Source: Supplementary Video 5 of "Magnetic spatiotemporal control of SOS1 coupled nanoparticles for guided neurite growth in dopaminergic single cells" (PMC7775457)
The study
The authors express HaloTag fusions of RAS-pathway proteins in cultured cells and put magnetic nanoparticles into the cytoplasm. The particles carry the HaloTag ligand, which binds the tag covalently. A small magnetic tip, steered by a micromanipulator, is then used to apply a local field.

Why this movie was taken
It is the test with ligand-carrying particles; Videos 1-4 show the control with particles lacking the ligand. Living human SH-SY5Y neuroblastoma cells were transfected with HaloTag-SOS1cat-Clover (catalytic domain of the RAS activator SOS1) and microinjected with the particles. Green is Clover, so it reports the fusion protein. The particles' red fluorescence is in a separate video. Single panel, fluorescence microscopy, 60x water objective; printed clock from 0 s to 6 min 40 s, about 10 s between distinct images; scale bar 20 µm. For what appears to be this recording, the paper says the tip is in the field from about 1 min 10 s to 5 min 30 s. Brightness was not stated to be bleaching-corrected in the video.

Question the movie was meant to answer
Does the distribution of the green fusion protein within the cells change in relation to the magnetic tip, and if so where and when?

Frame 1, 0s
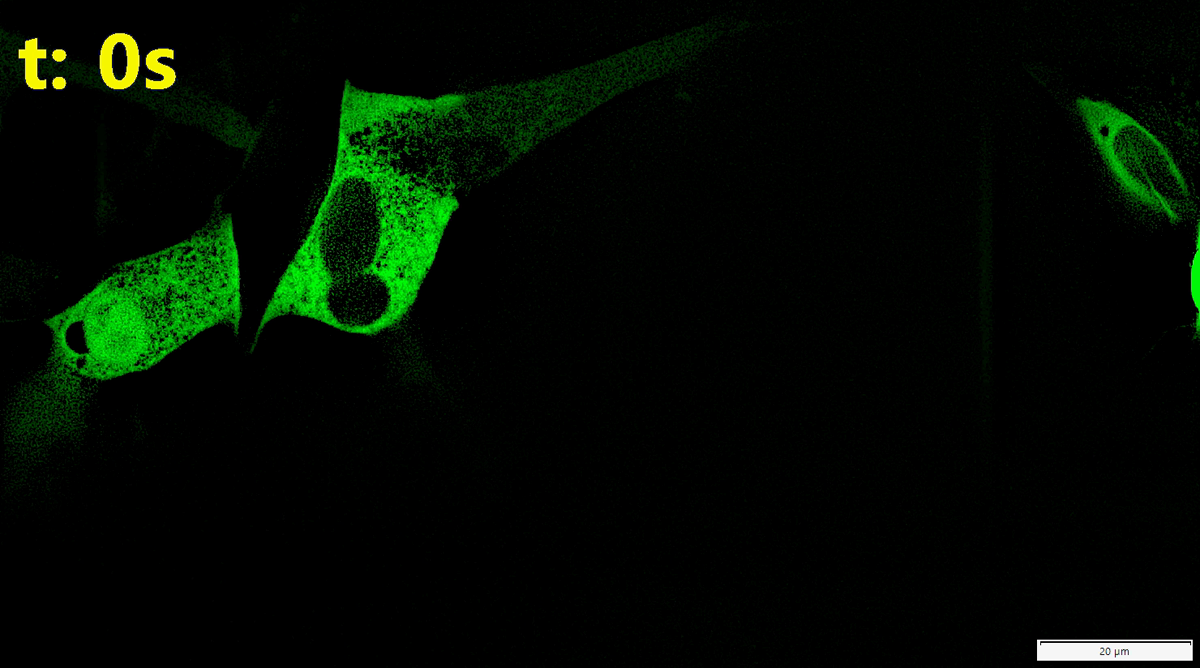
SOS1 is an exchange factor that switches on RAS by helping it release GDP and take up GTP. RAS sits on membranes, so where SOS1 is matters: normally, activated receptors recruit it to the plasma membrane through the adaptor GRB2 (PMC5414354). The catalytic fragment used here lacks the GRB2-binding tail and most other targeting parts, so it should be largely cytosolic, although SOS fragments without that tail can still reach membranes through RAS·GTP itself (PMC5414354). In this experiment the carrier is a magnetic particle covalently bound through HaloTag, and the question is whether a tip can pull enough fusion protein to build a local pool against diffusion and cytoplasmic crowding.

The tip is not yet in the field, so this is the baseline. The fusion fills the cytoplasm of the large central cell and thins into its long process. The outer margin of the flank below the process base, with a bright knob at its upper corner, is already about a quarter brighter than the opposite margin, probably because the cell is thicker there. Small dark gaps are probably organelles or vesicles that exclude the fusion. It is scarce in the oval nucleus, as expected for a protein of roughly 110-120 kDa, too large to pass nuclear pores readily; the rounder dark body beside it could be a vacuole or a second nuclear lobe. The left neighbour differs, with strong signal in its apparent nucleus, perhaps from entry during mitosis, a leaky envelope or cleaved fusion. The paired particle recording shows particles in the cytoplasm of both cells. Neither channel reports whether RAS is active.

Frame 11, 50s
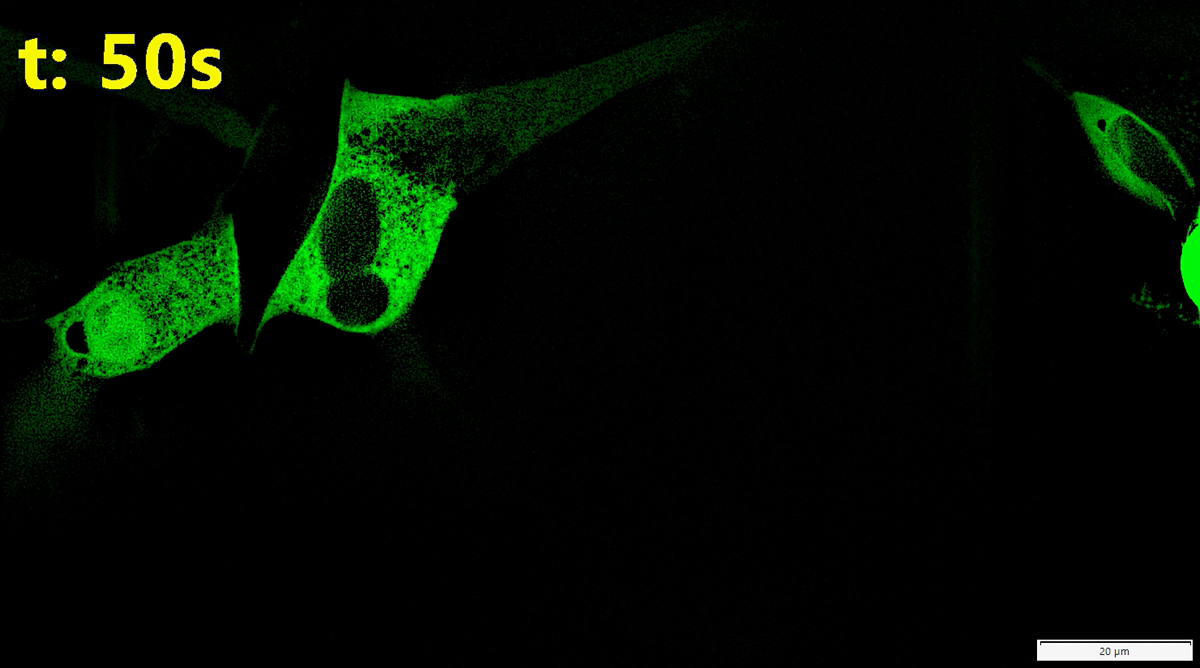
In the central cell and its left neighbour, SOS1cat stays essentially where it was over 50 s: scarce in the central nucleus, filling the nucleus next door, and with no clear new build-up along any edge. The fine cytoplasmic gaps rearrange slightly, as expected from organelle motion and scan noise. This steadiness probably reflects a dynamic balance, with unbound fusion diffusing freely while the cell architecture sets where it can go. Any slight overall dimming would fit bleaching better than export or degradation. The paired particle recording is already less still: from about 30 s the particles begin to shift from the flank facing the left neighbour toward the opposite flank, perhaps because the tip is approaching from outside the field.

The cells at the far right behave differently. They hold steady until 40 s, then at 50 s the small cell and its nucleus shift by roughly a micrometre, its outline changes, and the very bright rounded body extends further into view with a speckled patch beneath it. In the particle recording the tip comes into view beside these cells at just this time, still about 84 µm from the central cell's flank, so a mechanical push or local focus change as it arrives is likely. It is displacement of whole cells, not evidence that SOS1cat moved within them.

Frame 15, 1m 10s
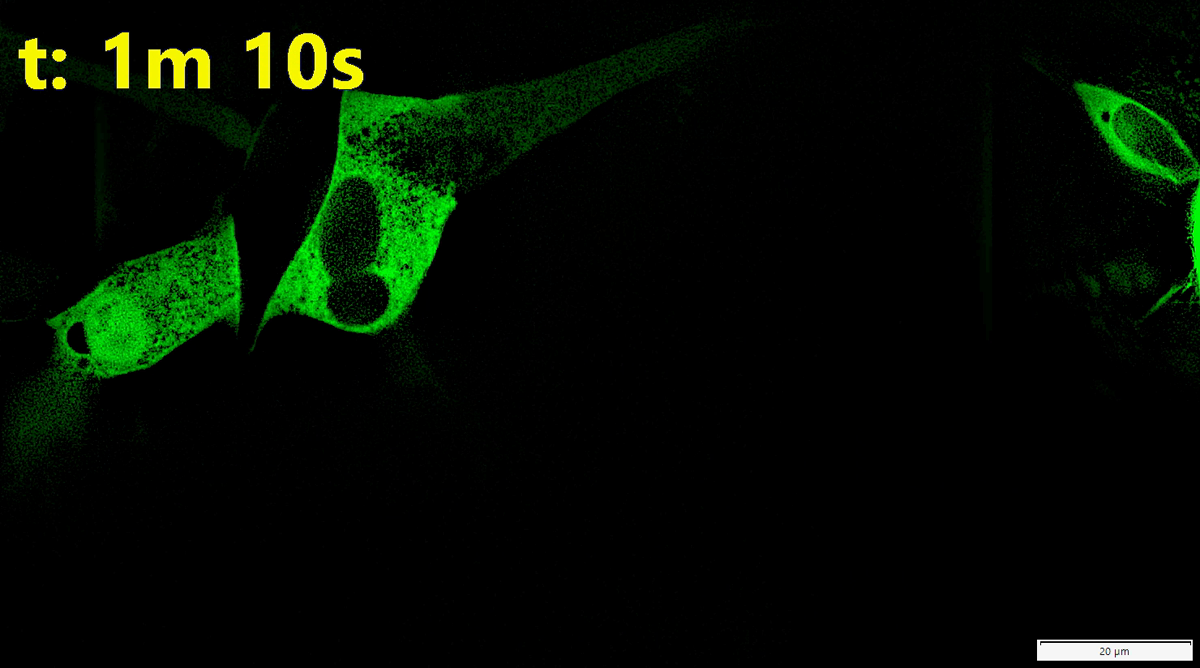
SOS1cat has barely relocated in the central cell as the reported field period begins. No edge becomes brighter, but the flank facing the left neighbour has dimmed slightly more than the far flank, a difference of only a few per cent since the start. The fusion around the central cell's dark rounded body was already there. In the paired particle recording the tip now stands about 54 µm from the flank below the process base, and particles are clearly richer on that flank than on the opposite one. Fusion lagging behind particles is plausible: unbound SOS1cat should diffuse across a cell within tens of seconds and even out, so a lasting pool would have to ride on particles, and the particle-bound share may be small. The left neighbour keeps its outline and nuclear contrast, although its particles too have begun to gather along the edge facing the central cell.

The far-right cells change again, mainly between 1 min and 1 min 10 s. The small cell shifts and narrows, the bright body withdraws toward the field edge, and thin projections and faint patches appear beside it. This coincides with the tip moving about 30 µm inward past them, so pushing or tilting by the tip assembly is likely; it does not show SOS1cat being pulled within a cell.

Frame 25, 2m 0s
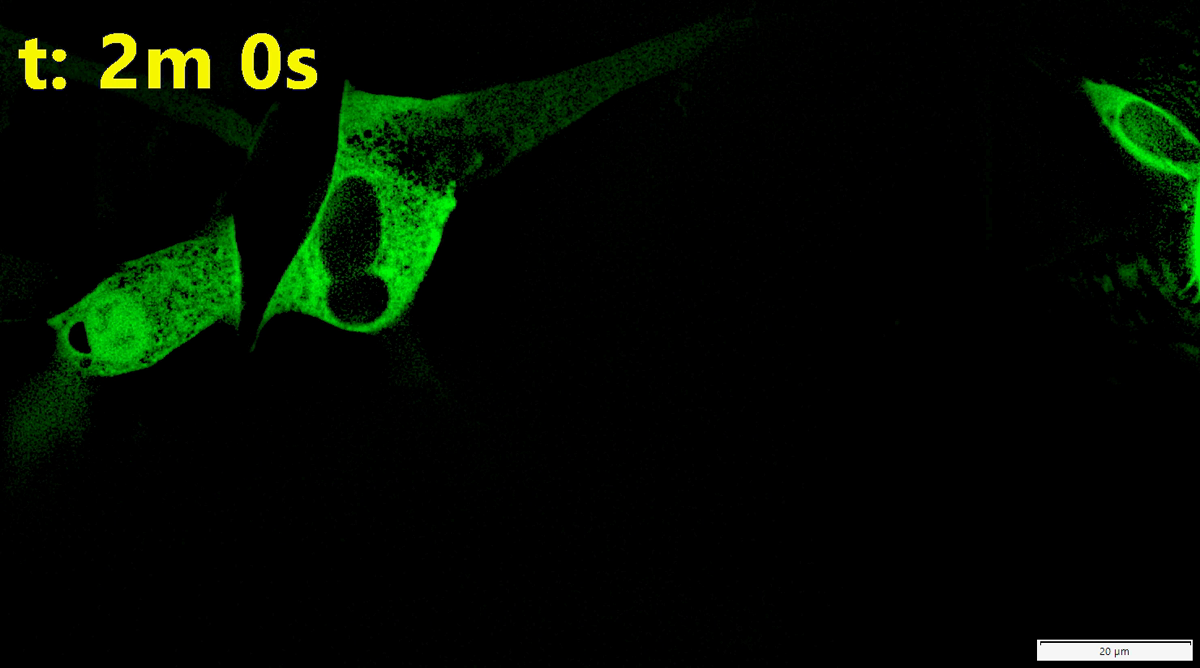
SOS1cat changes very little in the central cell between 1 min 10 s and 2 min. The flank below the base of the long process, facing away from the left neighbour, remains the brighter one and its upper corner knob stands out slightly more, but both were prominent at the start, and the contrast between this flank and the opposite one does not grow over these 50 s. That fits a tip that has hardly moved, staying about 54 µm away in the paired particle recording. There the particles become only slightly more one-sided, as expected if they have neared a balance between a weak distant pull and the drag and spreading that oppose it. The small asymmetry in SOS1cat is a candidate response, to be tested by whether it grows when the tip comes closer and then reverses. The nucleus still excludes most of the fusion.

A faint thread hanging from the lower edge of the long process is a little more distinct than before and carries both fusion and particles. The left neighbour shows no polarized gain of SOS1cat, even though its particles are gathered along the edge facing the central cell. The far-right small cell keeps shifting and its dark vacuole-like spot fades from view, consistent with continued displacement or tilting.

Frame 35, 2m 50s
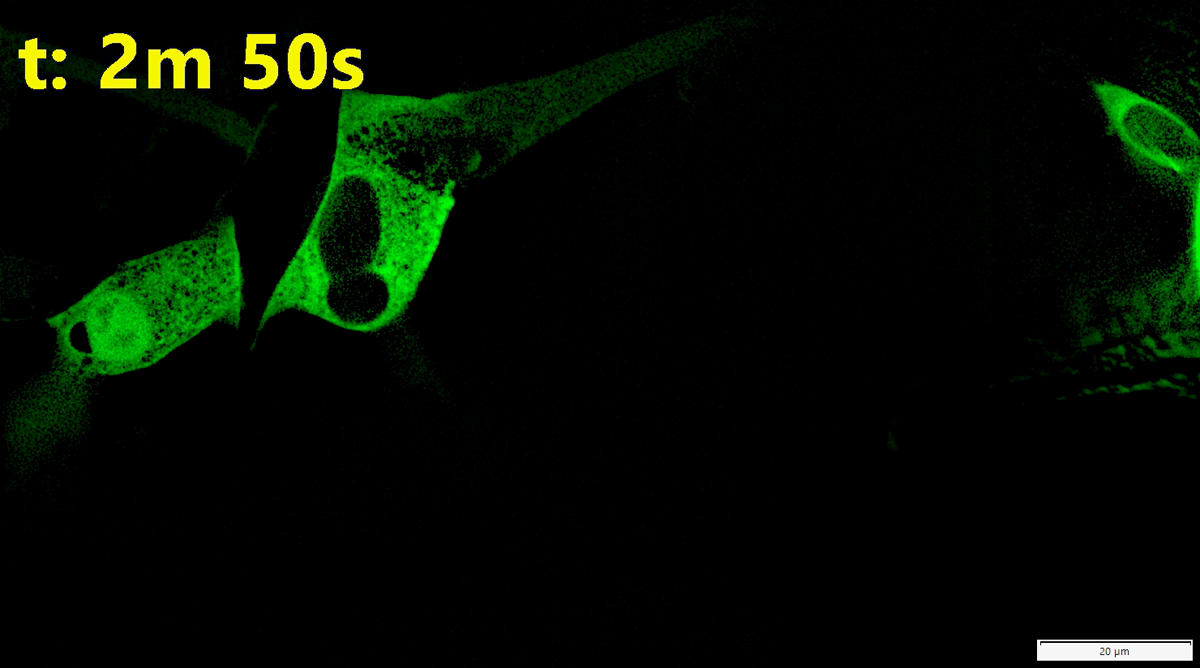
SOS1cat stays slightly richer along the central cell's flank below the process base. By 2 min 50 s its contrast with the opposite flank has risen only marginally since 2 min, and the knob at its upper corner persists much as it began. Unbound fusion would even out within this time, so a lasting difference fits protein held on slowly moving particles, added to a flank that was brighter from the start. The paired particle recording supports this, with particles gradually more concentrated along the same margin. Particle-borne fusion may be only a small part of the total, leaving a large diffusing pool. The nucleus still excludes most SOS1cat, and the left neighbour gains no edge pool of it.

At far right, a faint sheet with ridges spreads beside the bright body from 2 min 30 s. In the particle recording the tip jumps about 13 µm at that moment, so the sheet and ridges are probably light from the tip's shaft, or cell surface disturbed by it, rather than normal lamellipodial growth or RAS-driven ruffling. The tip remains roughly 60 µm from the enriched flank, which may be why the response is still so modest.

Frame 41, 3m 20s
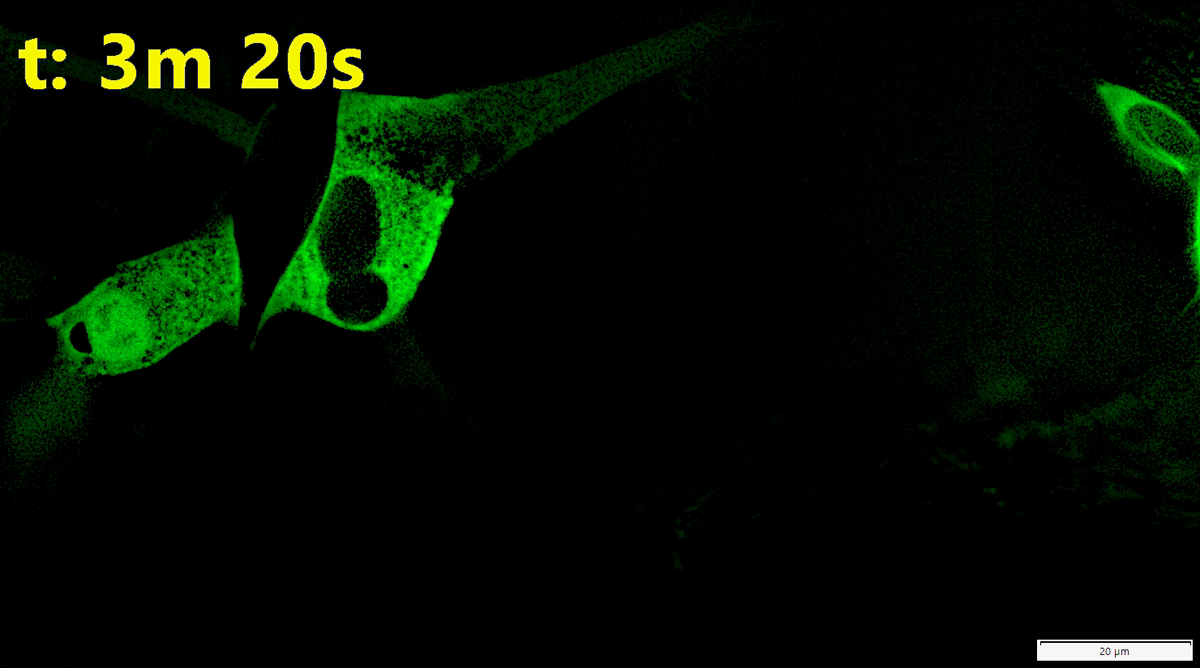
The central cell's SOS1cat now becomes visibly more one-sided. Between 2 min 50 s and 3 min 20 s the outer margin of the flank below the process base holds its brightness while the opposite flank and the left neighbour dim, so the contrast across the cell rises by about 5%. The main step follows 3 min, when the tip in the paired particle recording moves from about 61 to 48-50 µm from this flank, to a position beyond the faint lower process. The particles respond more strongly, rising along the flank by about a fifth and falling on the opposite side. A stronger pull dragging particles, with a minority of the fusion attached, would explain both. A general focus change is a poorer explanation, since it would not be expected to move particles so selectively to one side. The nucleus still excludes most of the fusion, and the left neighbour gains no edge pool of SOS1cat despite further particle gathering at its facing edge.

At far right, the ridged sheet abruptly gives way by 3 min 10 s to broader, fainter patches and haze, while the central cell's outlines hold. The change coincides with the tip's jump, so these are probably parts of the tip's shaft or material disturbed by it, rather than SOS1cat transport or RAS-driven spreading.

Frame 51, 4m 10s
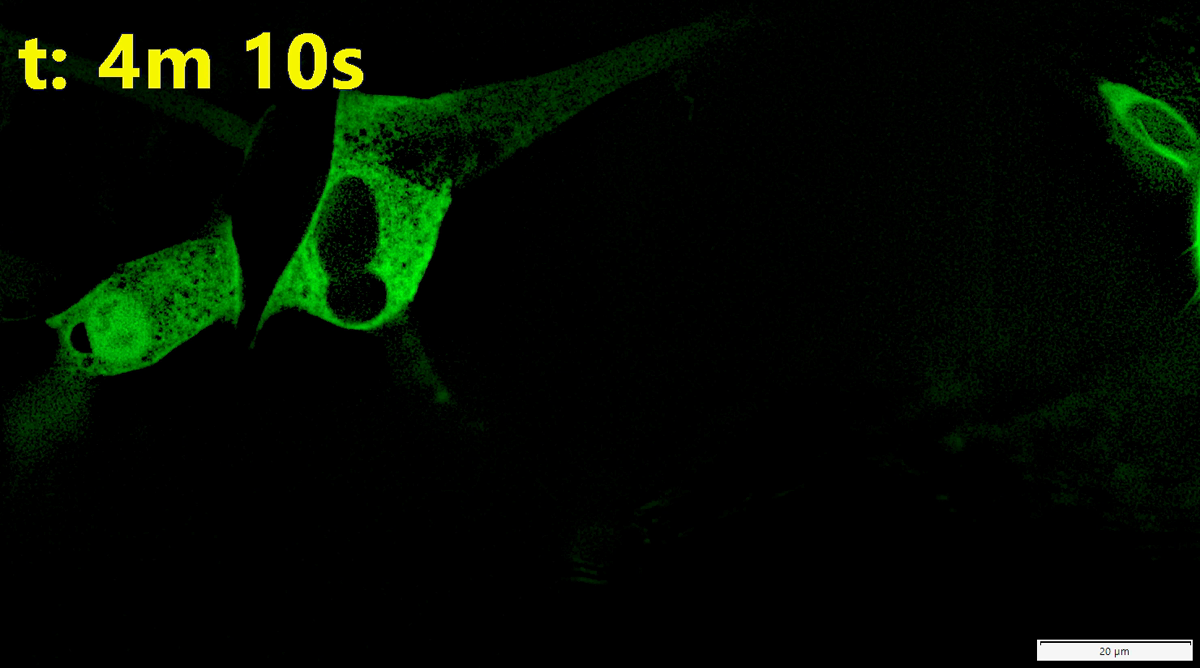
SOS1cat reaches its greatest asymmetry in the central cell. By 4 min the enriched flank below the process base is about a fifth brighter than the opposite flank, from near equality at the start, and the difference is larger still in the outermost 2 µm. This margin brightens slightly, lowest and strongest near 4 min, while the opposite flank dims more than bleaching in the left neighbour accounts for, so fusion has shifted across the cell rather than merely coming into focus. In the paired particle recording particles show the same pattern several times more strongly, so much of the SOS1cat must be unbound. The faint process below the flank also gains fusion, and from about 3 min 50 s a small spot forms near its end in both channels.

A faint curved edge lies about 12 µm from this spot at 4 min. It matches the tip in the particle recording, which comes within about 10-12 µm of the spot and 30 µm of the flank at 3 min 50 s to 4 min, then retreats to nearly 30 µm from the spot by 4 min 10 s. The far-right patches move with the tip and are probably its shaft. The thread below the long process has lengthened by a few micrometres toward the tip, carrying particles and a little fusion. The left neighbour gains no edge pool of SOS1cat, although its particles have clearly gathered along its facing edge.

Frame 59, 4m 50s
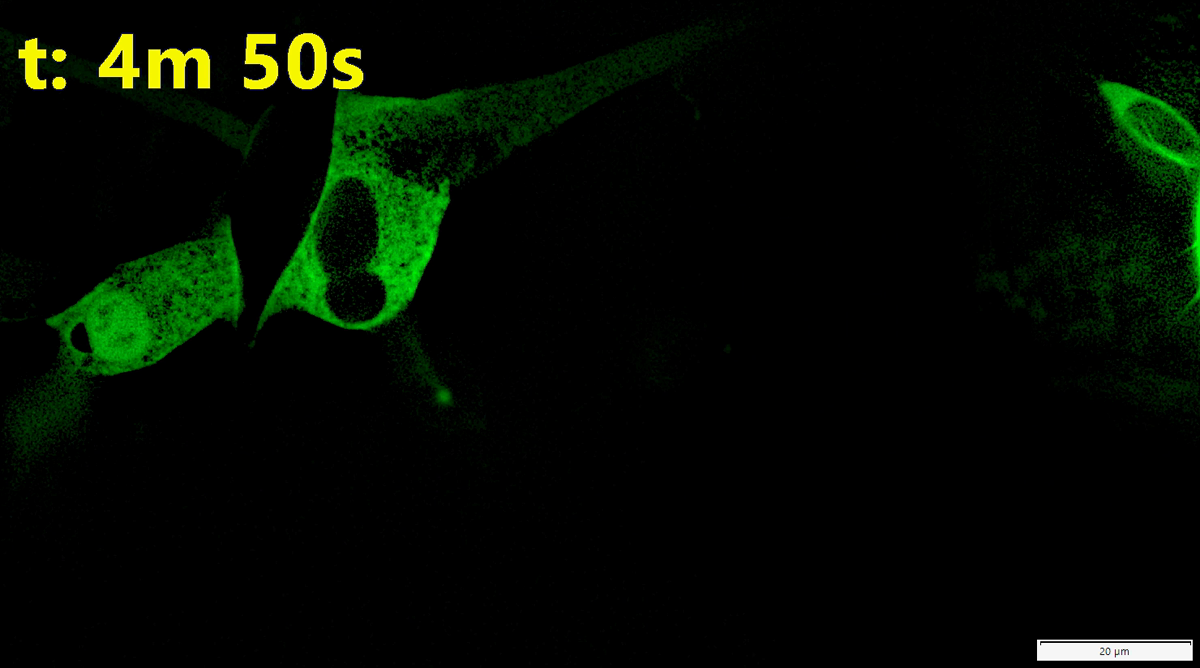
SOS1cat now concentrates most clearly near the end of the central cell's faint process, below the enriched flank. The spot there roughly doubles in brightness between 4 min 10 s and 4 min 40 s and holds through 4 min 50 s without moving measurably, while the process leading to it does not brighten. Freely diffusing fusion should spread back along the process, so the protein is probably held on particles trapped near its end, or in a vesicle or swelling. The paired particle recording supports this, because a particle spot grows at the same place and in step; a focus change could still alter both channels, but the slow growth through the tip's stay makes transport the better reading. The flank's enrichment has stopped growing and is marginally below its 4 min peak. The left neighbour gains no edge pool of SOS1cat.

The tip stays about 24-29 µm from the spot until 4 min 40 s. By 4 min 50 s it has moved about 20 µm, up beside the cell, and its faint edge and the far-right patches move with it while the adjacent cells stay put. This supports the patches being part of the tip assembly rather than cell membrane. The spot survives this first repositioning, but withdrawal remains the stronger test.

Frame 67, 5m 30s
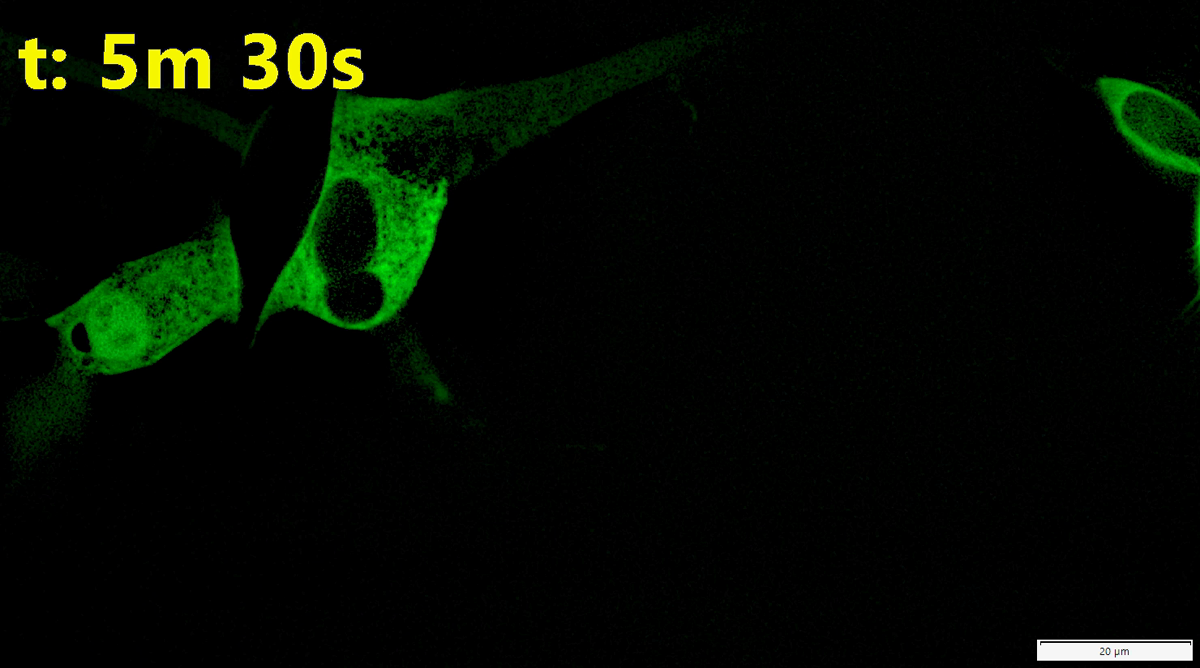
SOS1cat begins to relax in both of the central cell's enriched regions as the tip moves off. The spot near the end of the faint process dims by about a quarter by 5 min, soon after the tip repositioned, and by 5 min 30 s it is a weaker, elongated smear at a little over half its peak, while the process behind it stays as full or slightly fuller. A weakening pull could let particle-borne fusion spread back along the process. The covalent HaloTag bond should not release, so any dispersal would have to be of the particles themselves or of unbound fusion; in the paired particle recording the particle spot dims and smears in the same way. The flank below the long process also loses part of its contrast with the opposite side, more clearly in the particles, though it remains the richer side. The left neighbour gains no edge pool.

Near 5 min the tip stands level with the flank, about 30 µm away and below the long process; the thread hanging from that process stretches further toward it in the particle recording, probably a thin membrane tube pulled by trapped particles. At far right, the patches shrink until 5 min 20 s and vanish by 5 min 30 s as the tip leaves, while the small cell broadens and its cytoplasmic rim thickens, probably as mechanical pressure or tilt eases.

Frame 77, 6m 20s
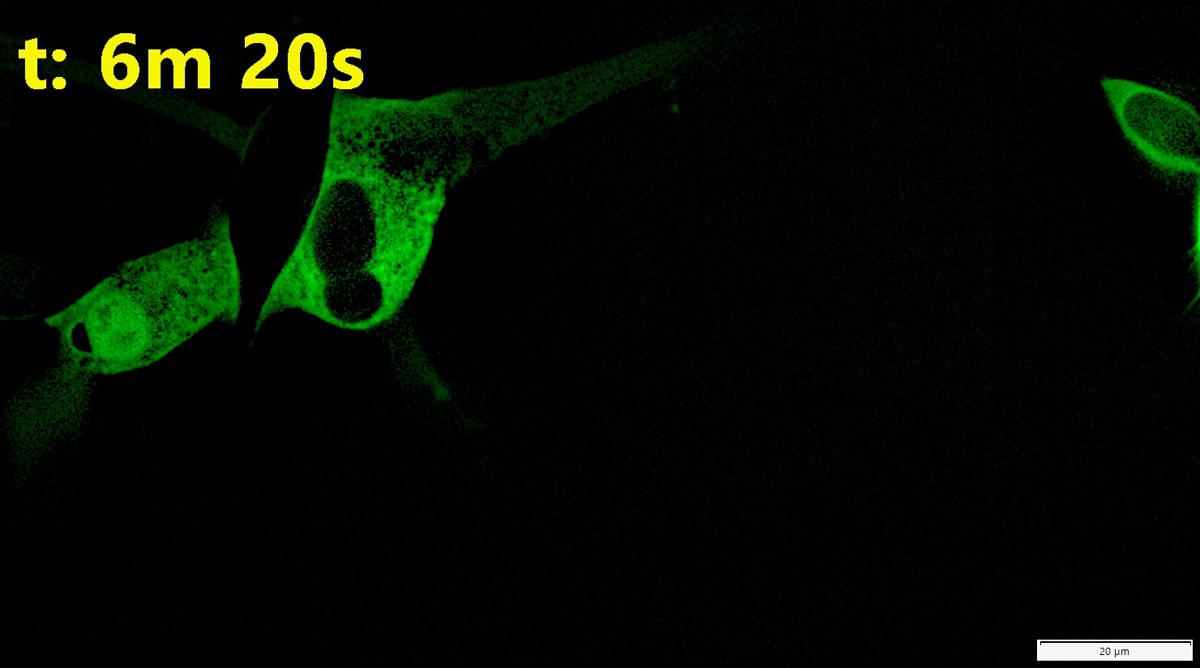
With the tip withdrawn, the central cell's SOS1cat largely holds the partly relaxed pattern it had already reached by 5 min 30 s. The enriched flank below the long process looks softer and its upper knob is less prominent than before withdrawal, but its contrast with the opposite flank scarcely changes over these 50 s and remains above the starting level. Near the end of the faint process, the spot fades only slowly, to about half its peak, and creeps back toward the cell body by less than a micrometre. Without a pull, particle-bound fusion should spread slowly through crowded cytoplasm, and particles lodged in cortical actin or clumped together might not return at all. In the paired particle recording particles do partly repopulate the opposite flank, yet stay more one-sided than at the start, so incomplete recovery of the fusion is what one would expect.

Most of the reversal therefore came as the tip moved away, not in the minute after it left. Bleaching dims both cells alike and does not explain the remaining asymmetry. The thread below the long process persists, now ending in a compact bead of fusion. The left neighbour still shows no edge pool of SOS1cat, while the particles gathered at its edge have largely dispersed. The far-right cell now stays nearly still, consistent with its earlier shifts being caused by the tip.

